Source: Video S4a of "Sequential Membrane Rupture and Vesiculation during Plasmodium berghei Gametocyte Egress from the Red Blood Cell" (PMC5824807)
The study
The authors use live high-speed video, antibody labelling and electron microscopy to examine how male and female gametocytes of the rodent malaria parasite leave the red blood cell. Two membranes surround the parasite: the parasitophorous vacuole membrane and the red blood cell membrane.

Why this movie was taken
It is one of four example recordings of a female gametocyte (Female 4 in Fig. 1). Infected mouse blood was diluted 1:100 in medium that activates gametocytes, and observation began about 2 min later. It was filmed in differential interference contrast with a 100x objective and a high-speed camera. There is one grey-scale panel with no fluorescent marker. The strain and the frame interval are not stated for this movie. This is the first of three consecutive parts (S4a, S4b, S4c), with a stated duration of one minute; no clock or scale bar is visible in the frames supplied. The paper does not say which cell in the field is the one followed.

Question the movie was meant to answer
What visible changes, if any, occur in an infected red blood cell and its parasite after activation, and when?

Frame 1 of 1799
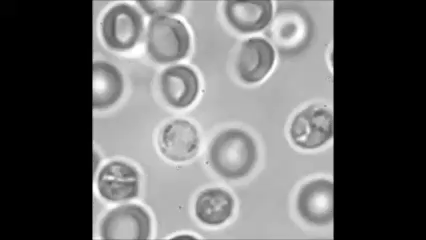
A mature female gametocyte lies inside a red blood cell, enclosed by its own plasma membrane, then the parasitophorous vacuole membrane, then the host membrane. In the mosquito gut, cooling, rising pH and xanthurenic acid wake it. From other work, cGMP signalling through the kinase PKG and a calcium rise trigger secretion, including from osmiophilic bodies, whose proteins help break the two membranes. The vacuole membrane ruptures first and the host membrane second, freeing a female gamete for fertilisation. In P. berghei the pore-forming protein PPLP2 is needed to rupture the host membrane but is described as male-specific, so what opens it around a female is less clear (PMC7349110). Activating medium imitates the gut here, and the recording asks what changes become visible and when.

About two minutes or more after activation, most neighbouring red cells look uninfected: smooth, haemoglobin-filled, with the dimples or folded cups of a flexible disc. One pale, round cell near the centre carries dark granules, probably haemozoin, the crystal left from digested haemoglobin, making it a good gametocyte candidate. Its weak contrast could mean that the parasite nearly fills its host or that haemoglobin has already leaked out; one frame cannot decide. Three other cells have complex interiors and may also be infected, but their stage and sex are uncertain. No parasite is clearly caught emerging, and the two surrounding membranes cannot be resolved separately, so the vacuole's state remains unknown.

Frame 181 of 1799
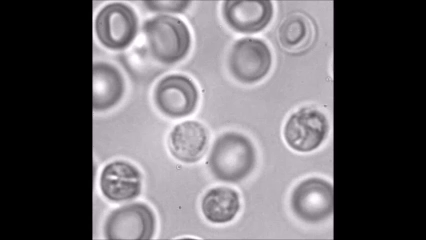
No gametocyte leaves its host in this interval. All three cells with complex interiors stay rounded and keep a continuous edge, so any activation signalling under way has not yet produced a visible opening. The pale candidate remains weaker in contrast than its neighbours even as the focus shifts, so focus alone does not explain it. Haemoglobin loss from its host is now somewhat more likely, though no sudden fading is seen. Its granules keep their arrangement: dark clusters at opposite sides of the periphery are there at the start and again at the end, and look scattered only while the focal level moves away in between. There is thus no sign yet of granules moving within the parasite as the cell drifts against two red cells. A narrow clear margin now borders part of its granular body, perhaps the remaining host envelope, but an optical halo could look the same.

The uninfected cells tilt and flex their cups, as expected of soft, drifting discs. The vacuole membrane still cannot be judged.

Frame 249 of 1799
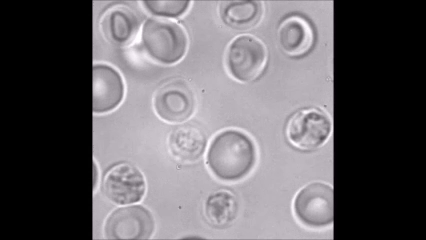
The gametocytes have still not broken out. The three cells with complex interiors keep their rounded outlines, so any signalling or secretion under way has not visibly opened a host cell. The small infected-looking cell below the pale candidate seems to gather its dark material inside a pale rim, as a parasite rounding up within its host might. However, uninfected cells fade and gain similar rims as the focus moves, so neither rounding nor haemoglobin loss can be inferred here.

The pale candidate stays weak in contrast at every focal level, which still fits a haemoglobin-poor host. Its granules look more central now, but this is probably a different optical slice rather than transport. The clear margin beside them could also be an effect of focus.

Two red cells I took as uninfected now show small round internal features, perhaps young parasites or just membrane folds, so that label was too firm.

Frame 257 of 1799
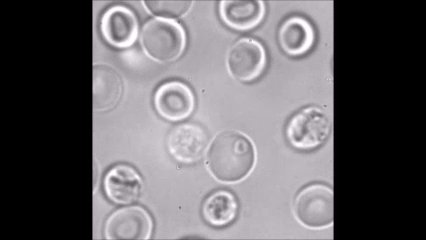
The gametocytes remain enclosed, and nothing here shows a step towards egress. If the part lasts one minute, this interval is only about a quarter of a second, and infected and uninfected cells gain or lose their rims together. That points to refocusing, not haemoglobin loss or membrane rupture, and it weakens the earlier hint that the small cell below the pale candidate was rounding up.

The new focal level separates the contents better. The large infected cell nearest the field edge holds discrete dark granules beside a denser curved band, so it is as plausible a gametocyte as the pale cell. The pale cell's granules no longer look dark, so I was too confident in calling them haemozoin.

The smooth, rounded red cell touching the pale candidate shows a small, sharply bounded body that stays in place. It could be a young parasite, a vacuole or a membrane pit. The cell's large size and lack of a clear dimple might suggest a reticulocyte, the host P. berghei prefers.

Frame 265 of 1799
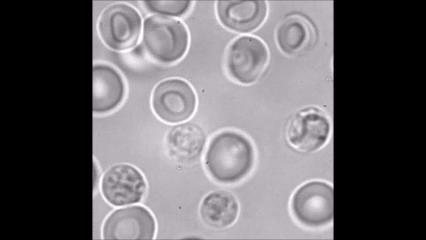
The gametocytes are still enclosed, with no sign of vacuole or host membrane opening. Every cell changes rim and density in one step, within a few frames, so this is another focus shift, not a response to activation.

The new optical slice does help show how the parasites sit in their hosts. In the infected cell at the lower left, the dark bar resolves into granules spread across almost the whole profile, as expected if a mature parasite nearly fills the red cell. The infected cell near the right edge keeps its dense curved band, with a paler margin on one side that may be leftover host cytoplasm.

The smooth red cells now look dense, presumably with haemoglobin, while the pale candidate barely differs from the medium, strengthening the case for a haemoglobin-poor cell. Its smooth neighbour's small body vanishes and a bright centre appears, so the body is probably shallow, and my reticulocyte suggestion is weaker.

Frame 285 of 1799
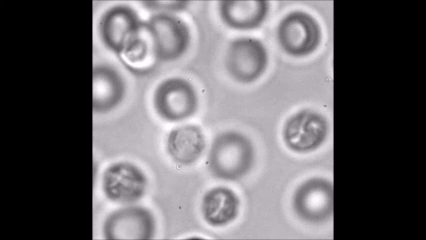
The gametocytes stay inside their hosts over these two-thirds of a second or so, and none of the three infected-looking cells opens or loses its rounded outline. Infected and uninfected cells change density together as focus continues through the sample, so this is not haemoglobin loss.

Each of the three shows bright streaks among its granules: one crosses the lower-left cell and then breaks up, while others appear in the remaining two. They could be clefts between dense parts of the parasite or crystals acting as small lenses; I would not read them as vacuole rupture. The cell near the right edge loses its pale margin, weakening my suggestion of leftover host cytoplasm.

The pale candidate remains faint but gains a clear, continuous edge, with granules mostly at its periphery, so it is still an enclosed cell or free parasite.

Between two upper-left red cells, an earlier bright blur resolves into a small structured body. It probably lies at another height and could be a parasite or a platelet; nothing shows it emerging.

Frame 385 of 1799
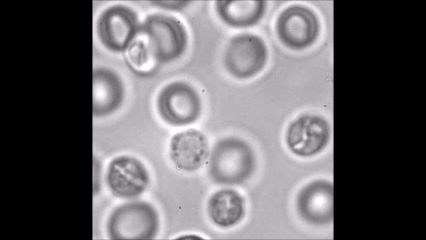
The gametocytes still show no sign of leaving over these three seconds or so. All three infected-looking cells remain rounded with continuous edges, and their drift and the flicker in granule contrast follow neighbouring cells and focus.

The parasites' internal layout, however, is proving durable. A straight pale band now spans the lower-left cell and persists, and the streak in the small cell below the pale candidate breaks into spots, then partly returns. I earlier described the lower-left streak as breaking up, but that was probably a change of optical slice. These look like lasting boundaries, perhaps between parasite and host cytoplasm or between parasite lobes, rather than new ruptures.

The pale candidate's granules again look dark and sit mostly around its periphery, so haemozoin is plausible once more. Female secretory vesicles move toward the surface after activation in other work, but they are probably too small to identify here. A thin outer rim appears briefly, then is lost as focus shifts, so it cannot establish a separate host membrane.

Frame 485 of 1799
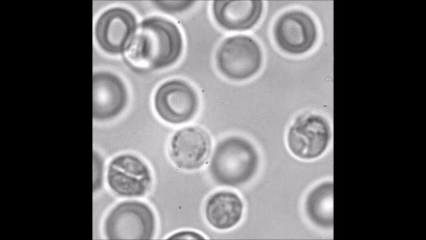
The gametocytes still show no clear egress over these three seconds or so. Focus swings away from the cells and back, blurring the pale band in the lower-left parasite before it returns along much the same line. That supports a lasting boundary between two lumpy compartments, not a tear.

The pale candidate again shows a thin outer rim around its ring of granules, with a clear gap on the side facing its large neighbour. Its return at a similar focal level favours a haemoglobin-poor host envelope around a parasite, though a halo remains possible.

The infected cell near the right edge now has an irregular, paler margin beside its dense contents, on the side facing the field's centre and top. This could be thin host cytoplasm or an early surface change, but focus altered too.

The body between the upper-left red cells briefly resolves into a folded oval not much smaller than a red cell, so my platelet suggestion looks unlikely; it may be another infected cell at a different height.

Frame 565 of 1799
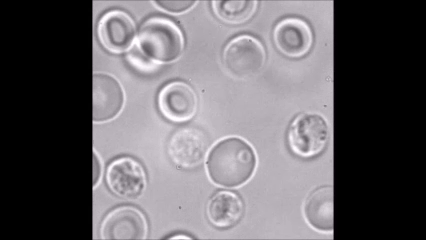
The gametocytes remain enclosed over these three seconds or so; none of the three infected-looking cells opens, shrinks or spills its contents. Their density changes reverse with focus, as do those of uninfected cells, so they give no evidence of haemoglobin loss.

The lower-left parasite's pale band turns dark along the same line, then dissolves into granules in another optical slice. That fits a lasting cleft or interface of different refractive index, not a tear. The cell near the right edge regains a smooth rim around its dark curved granular band, so its earlier irregular margin was probably not a surface change heralding egress.

The body between the upper-left red cells briefly resolves into a rounded, structured cell about the size of its neighbours. This strengthens the case for a whole infected cell at another height.

The pale candidate's smooth neighbour again shows its small ringed body in the same place, so it is a real, lasting structure, perhaps a young parasite or vacuole.

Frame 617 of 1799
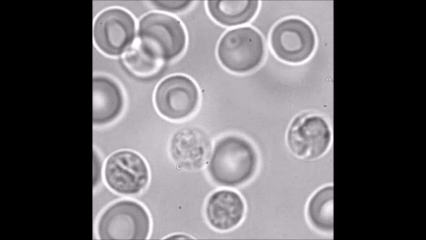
The gametocytes are still enclosed after these roughly two seconds, and no host cell opens or loses contents. Infected and uninfected cells lose, regain and reverse their rims as focus swings back and forth, so these changes are not a response to activation.

The comparison at this focal level is useful: the three infected-looking cells have a dense interior and sharp, unbroken rim much like the haemoglobin-filled red cells, whereas the pale candidate stays close to the medium in density. The three hosts have therefore probably kept their membranes sealed, although a dense parasite could contribute to that contrast. The pale cell's granules return, but no separate outer rim does, so an emptied host and a free parasite both remain possible.

In the infected cell near the right edge, the dark curved band now outlines a rounded mass set to one side, with lobed, streaked material beside it. This could be the parasite next to remaining host cytoplasm, a better reading than a simple dense band.

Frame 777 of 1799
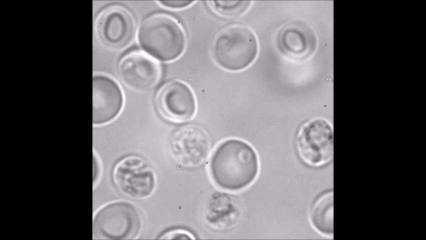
The gametocytes show no egress over these five seconds or so. The small infected cell below the pale candidate looks as if it might be losing haemoglobin: about a second earlier it had a sharp rim and grey interior, and now its rim is faint and dark clumps stand out. However, its interior is still clearly denser than the medium, unlike that of the pale candidate. The lower-left infected cell and the uninfected red cell at the upper right pale over the same period, so a shift in focal level is the likelier cause, and the small cell's host membrane is probably still sealed.

The lower-left infected cell keeps its rounded outline and dense interior, as a sealed host would. The pale candidate again shows a faint, continuous outline outside its granules.

The cell between the upper-left red cells slides clear of its neighbour and proves smooth, with a dimple-like centre and one small bright body. I was too confident in calling it infected: it is probably a red cell with at most a young parasite. Its lower neighbour simply tilts into a cup.

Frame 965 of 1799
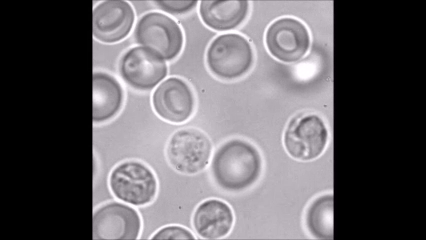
The gametocytes remain enclosed over these six seconds or so, and the small infected cell below the pale candidate keeps its haemoglobin. Its dense interior and sharp rim return within about two seconds and persist to the end, whereas haemoglobin leaking through a permeabilised membrane would not come back. Its earlier paling was a focus effect.

The pale candidate stays much less dense than the three infected-looking cells even as their rims sharpen, so its difference is probably real. It shows a continuous edge with granules across most of its profile, but still no lasting second envelope to distinguish an emptied host from a free parasite. Its outline does not visibly enlarge, so there is no sign here of its host swelling.

The infected cell near the right edge drifts fully into view, unbroken. Its dark curved band still borders a rounded mass beside lobed material, supporting a parasite set to one side of its host.

A smooth red cell near the top now shows a small ringed body that persists, perhaps a young parasite or a vacuole.

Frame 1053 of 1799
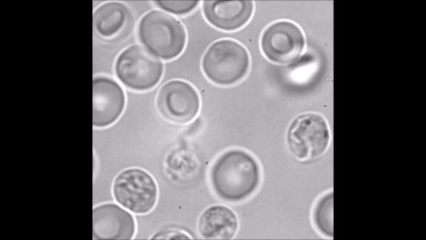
The pale candidate opens, the first change here that focus cannot explain. It is intact and only drifting until about 34 seconds into the recording; then, within about a tenth of a second, material bulges from the side facing the red cell above. It lengthens into a curved streak that reaches towards that red cell within about 0.3 seconds. By about half a second the streak has parted into a rod near the red cell and a short stalk still at the granular body. The cell also shifts away from the streak by about a fifth of its large neighbour's diameter, as recoil from a sudden expulsion would produce. Its infected and uninfected neighbours show no matching change, and a faint outline stays around its granules.

This suggests that contents under pressure escape through one local opening, which would fit vacuole material or membrane leaving through a pore in the host membrane. Lysis of a parasite or another pale cell could look similar; no gamete is seen leaving.

Such an outburst argues against my earlier idea of a host already emptied through an open membrane. One dark granule stays fixed as the cell moves, so it is a speck, not haemozoin. The three other infected-looking cells remain closed.

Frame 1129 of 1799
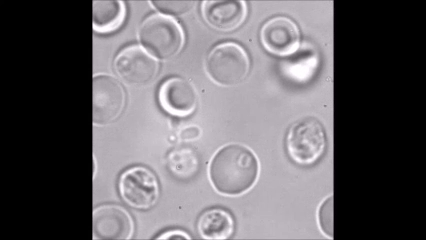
The material released by the pale candidate is probably membrane rather than a jet of fluid. Dissolved contents should disperse, yet over these two to three seconds the released pieces persist and become sharper. The rod becomes an oval body with a closed outline. The stalk at the cell's surface gives way to a small round bead and a short strand running towards the red cell above. This fits membrane tubes or flaps pinching and resealing into vesicles, as host membrane might after opening. Vacuole membrane or parasite fragments are also possible.

The granular body left behind stays compact, is somewhat narrower than before it opened, and has a clear, rounded edge. It could be a female gamete shedding its coverings, perhaps still inside a host membrane that has closed in around it. A lysed cell shrinking and blebbing is not excluded, and no gamete drifts free of an empty host.

The three other infected-looking cells remain closed. Their density changes, and the returning dark band in the lower-left cell, follow the focus.

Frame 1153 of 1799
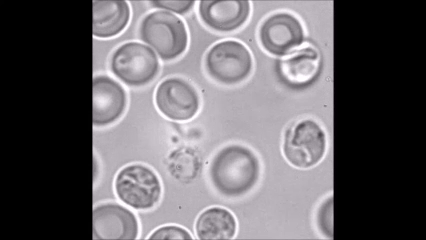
The opened pale cell makes no further visible move towards releasing a gamete in this interval of less than a second. Its bead, oval body and stalk keep their positions relative to one another as their contrast fades or reverses with focus, so the expelled material is still a set of discrete structures, as resealed membrane would be, and not a dispersing fluid.

The body left behind looks pale inside, with granules beaded around its margin, while closed infected cells at the same focus show dense interiors and sharp rims. This body was already that pale, and had its granules around its edge, before it opened, so its paleness does not favour a lysed cell over a gamete. It keeps a rounded, continuous edge, which a collapsing cell need not.

The other three infected-looking cells stay closed. Near the right edge, a folded cleft now separates a rounded mass from paler material beside it, supporting a parasite set to one side of a still sealed host.

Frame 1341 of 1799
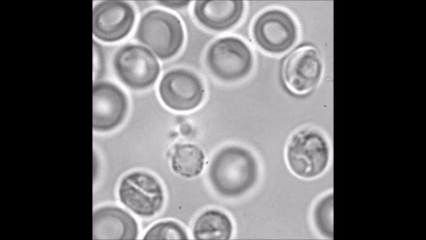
The membrane shed by the opened pale cell continues to break up and round off. In the first two seconds or so the stalk that reached toward the red cell above is replaced by two bodies: a dark round one just beneath that red cell, and a small one below it that briefly shows a closed outline, between the bead and the oval body. Four pieces are thus visible for a time; then the oval body can no longer be told apart from the middle one, through overlap or fusion. An open tube or flap pinching and resealing would do this, and the loss of the stalk argues against a lasting tether to the red cell.

The granular body stays compact, with beaded granules and a small faint bleb on one side. It alternates between a paler, broader look and a dense, sharp-edged one as focus swings, and each time it returns round and whole. That fits an intact gamete better than a disintegrating cell, though lysis is not excluded.

The other three infected-looking cells stay closed, and the lower-left cell's straight band returns intact. The refractile cell at the upper right turns, revealing a rounded internal mass and a small dark body; it may be infected too, or a folded red cell.

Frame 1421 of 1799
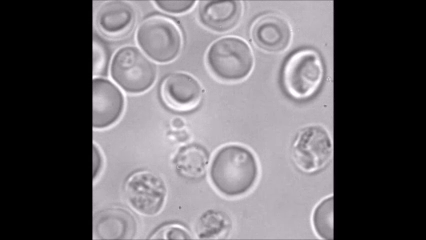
The membrane released by the opened pale cell looks settled into vesicles. Over these two to three seconds, the body nearest the red cell above comes into focus as a small closed ring, and it stays clustered with the bead and the middle body. That fits membrane that has resealed, though host and vacuole membrane cannot be told apart. The granular body drifts slightly toward its large neighbour and keeps its beaded margin. Its broader, paler look follows focus, so there is still no sign of a free gamete separating from a host.

The three other infected-looking cells lose their sharp rims and density, but so do several uninfected cells. This is the reversible paling seen before, not haemoglobin loss.

In the upper-left cluster, one smooth red cell's small body resolves into a bounded structure with dark spots inside, perhaps a young parasite or a vacuole. The refractile cell at the upper right now resembles a nearby cupped red cell, weakening my suggestion that it is infected.

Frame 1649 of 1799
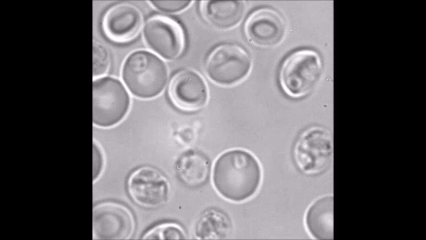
The three other infected-looking cells still keep their hosts closed over these seven to eight seconds. Two regain density and sharp rims before paling again or changing appearance with focus, and the lower-left parasite's straight band returns, so their contents have not leaked.

The opened pale cell releases nothing further. Its vesicles rearrange or turn over as a loose group, one fading while another looks cup-shaped, yet they stay beside the granular body. That fits resealed membrane drifting with its source, though neighbouring cells drift the same way, so a tether need not hold them. The body stays compact with scattered granules; gamete or lysed cell remains open.

In the upper-left cluster, the red cell's bounded body keeps its place and paired dark spots as the cell drifts, making a young parasite more likely than a simple vacuole. The refractile cell at the upper right now shows a persistent ringed dark body beside a dense mass, so I dismissed infection there too readily. Another granular, probably infected cell drifts in at the left edge.

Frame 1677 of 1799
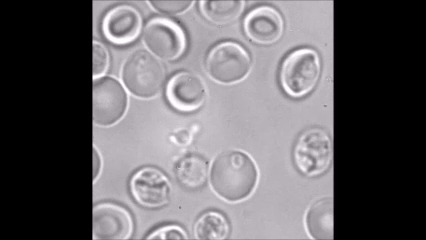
The gametocytes make no further move toward egress in this interval of about a second. The upper-left red cell carrying the probable young parasite fades almost to a ghost, but regains its haemoglobin-like density and sharp edge within a fraction of a second, then pales again. Haemoglobin lost through a permeabilised membrane would not return, so this is focus. The opened pale cell, in contrast, stays weak at each focal level here, which keeps a real difference in its contents likely.

Its released material still consists of two compact bodies flanking a ring-like one, as resealed membrane would. The three keep much the same arrangement, so the fading and cup shape I took for rearrangement or turning were probably largely focus. The young parasite's paired dark spots give way to a bright spot and then return, so they may be refractile structures and cannot be called pigment. The lower-left parasite's band persists, and the three other infected-looking cells remain closed.

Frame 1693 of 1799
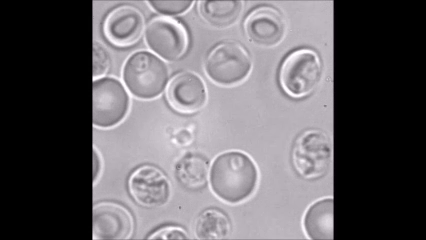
The gametocytes make no further move toward egress in this half-second or so. The smooth red cell beside the opened cell, and the upper-left host of the probable young parasite, both pale almost to ghosts and then recover their full density. Lost haemoglobin would not come back, so this is refocusing.

At this focal level the closed, small infected cell below has a faint rim and scattered granules, much like the opened cell. Paleness in one optical slice therefore cannot diagnose leakage; the stronger evidence is that the opened cell stays weak through the whole focal swing.

The middle vesicle of its released material regains a closed, rounded outline while its two companions fade, still consistent with resealed membrane. The lower-left parasite's band gives way to several streaks and granules, so my picture of two compartments divided by one boundary was probably too simple. The young parasite's paired dark spots return in the same place within a bounded oval, supporting a lasting structure.

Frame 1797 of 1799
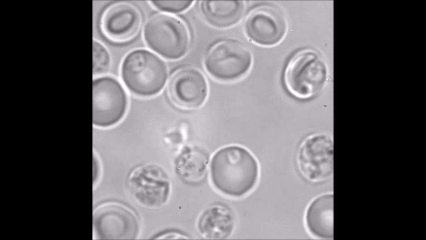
No further gametocyte opens in these last three to four seconds, so the pale cell's outburst remains the only event in this part that focus cannot explain. The three other infected-looking cells keep their rounded outlines; their granules sharpen and the lower-left parasite's streak returns with focus.

The opened cell's granular body drifts with its smooth neighbour toward the released vesicles, which lag behind, until a bright strand appears to meet its edge. That could be a membrane connection or simply overlap. The middle vesicle looks angular rather than round, so its earlier ring is weaker evidence for complete resealing. No gamete separates, and gamete versus lysed cell stays unresolved.

In the upper-left red cell, the probable young parasite's paired spots give way to one dark spot inside a tilted oval. It may be turning with its host or changing shape, as young parasites can. The refractile cell at the upper right keeps a rounded mass beside its curved fold, making infection more likely.

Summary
A gametocyte must cross its vacuole membrane and then the red cell membrane to become a free gamete (PMC7349110). In other work, cGMP–PKG signalling and calcium trigger the secretion that opens them. For about 34 seconds, nothing opened: all infected-looking cells drifted, and their changes in density reversed with focus. One pale, granular cell stayed close to the medium in density while they stayed clearly darker, probably because its host contained little haemoglobin. Its outline did not measurably swell in the last 14 seconds before opening. At about 34 seconds (between frames 965 and 1053), that cell abruptly expelled a curved streak and recoiled the opposite way, which suggests pressure released through a local opening. Within about half a second the streak had parted in two. At comparable focus its granular body was then some 7–10% narrower, while its neighbours were not. Over the next ten seconds (frames 1129–1341), the released pieces became up to four discrete bodies, probably membrane, which stayed beside the cell. Three other infected-looking cells stayed closed. The granular body remained round and whole, so a female gamete, perhaps still within a collapsed host membrane, is more likely than a lysing cell, but no gamete was seen separating.

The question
The movie answers it in part. One cell opened suddenly at about 34 seconds of recording, a little over two and a half minutes after activation if filming began near two minutes. Frames 965 and 1053 bracket it; frames 1129, 1341 and 1797 show the released material persisting as separate bodies. This is almost certainly the followed female: in videos S1 and S2 a similar pale, granular cell expels material from one side and contracts. In S4b and S4c the cell opened here stays round and granular for nearly two more minutes, with rounded bodies beside it. Three other infected-looking cells showed no lasting change (frames 1, 777, 1797), so opening was not synchronous, although their stage and sex are unknown. The movie does not show which membrane the released bodies came from, when the vacuole broke, or whether haemoglobin left during filming.

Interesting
First, the pale cell looked haemoglobin-poor before its outburst, yet its recoil suggests it was still under pressure. The parasite might have consumed most of its host's haemoglobin, or the host might have leaked before it opened. I am fairly sure of the paleness, unsure of the cause. Haemoglobin absorption imaging with a membrane-impermeant dye would test it.

Second, the expelled streak broke into compact bodies rather than dispersing, suggesting membrane that tubulates and reseals. I am fairly sure the bodies are discrete, less sure all are closed vesicles: the middle one looks angular in frame 1797, though round bodies are seen in S4b. Live labelling of TER-119 for host membrane and a tagged vacuole-membrane protein would identify their source.

Third, at least two smooth red cells carry small, lasting ringed bodies (frames 777 and 1797), probably young parasites but possibly vacuoles or membrane pits. If parasites, they would be useful controls in the same field: neither host opened. A DNA dye with a constitutive parasite reporter would decide.

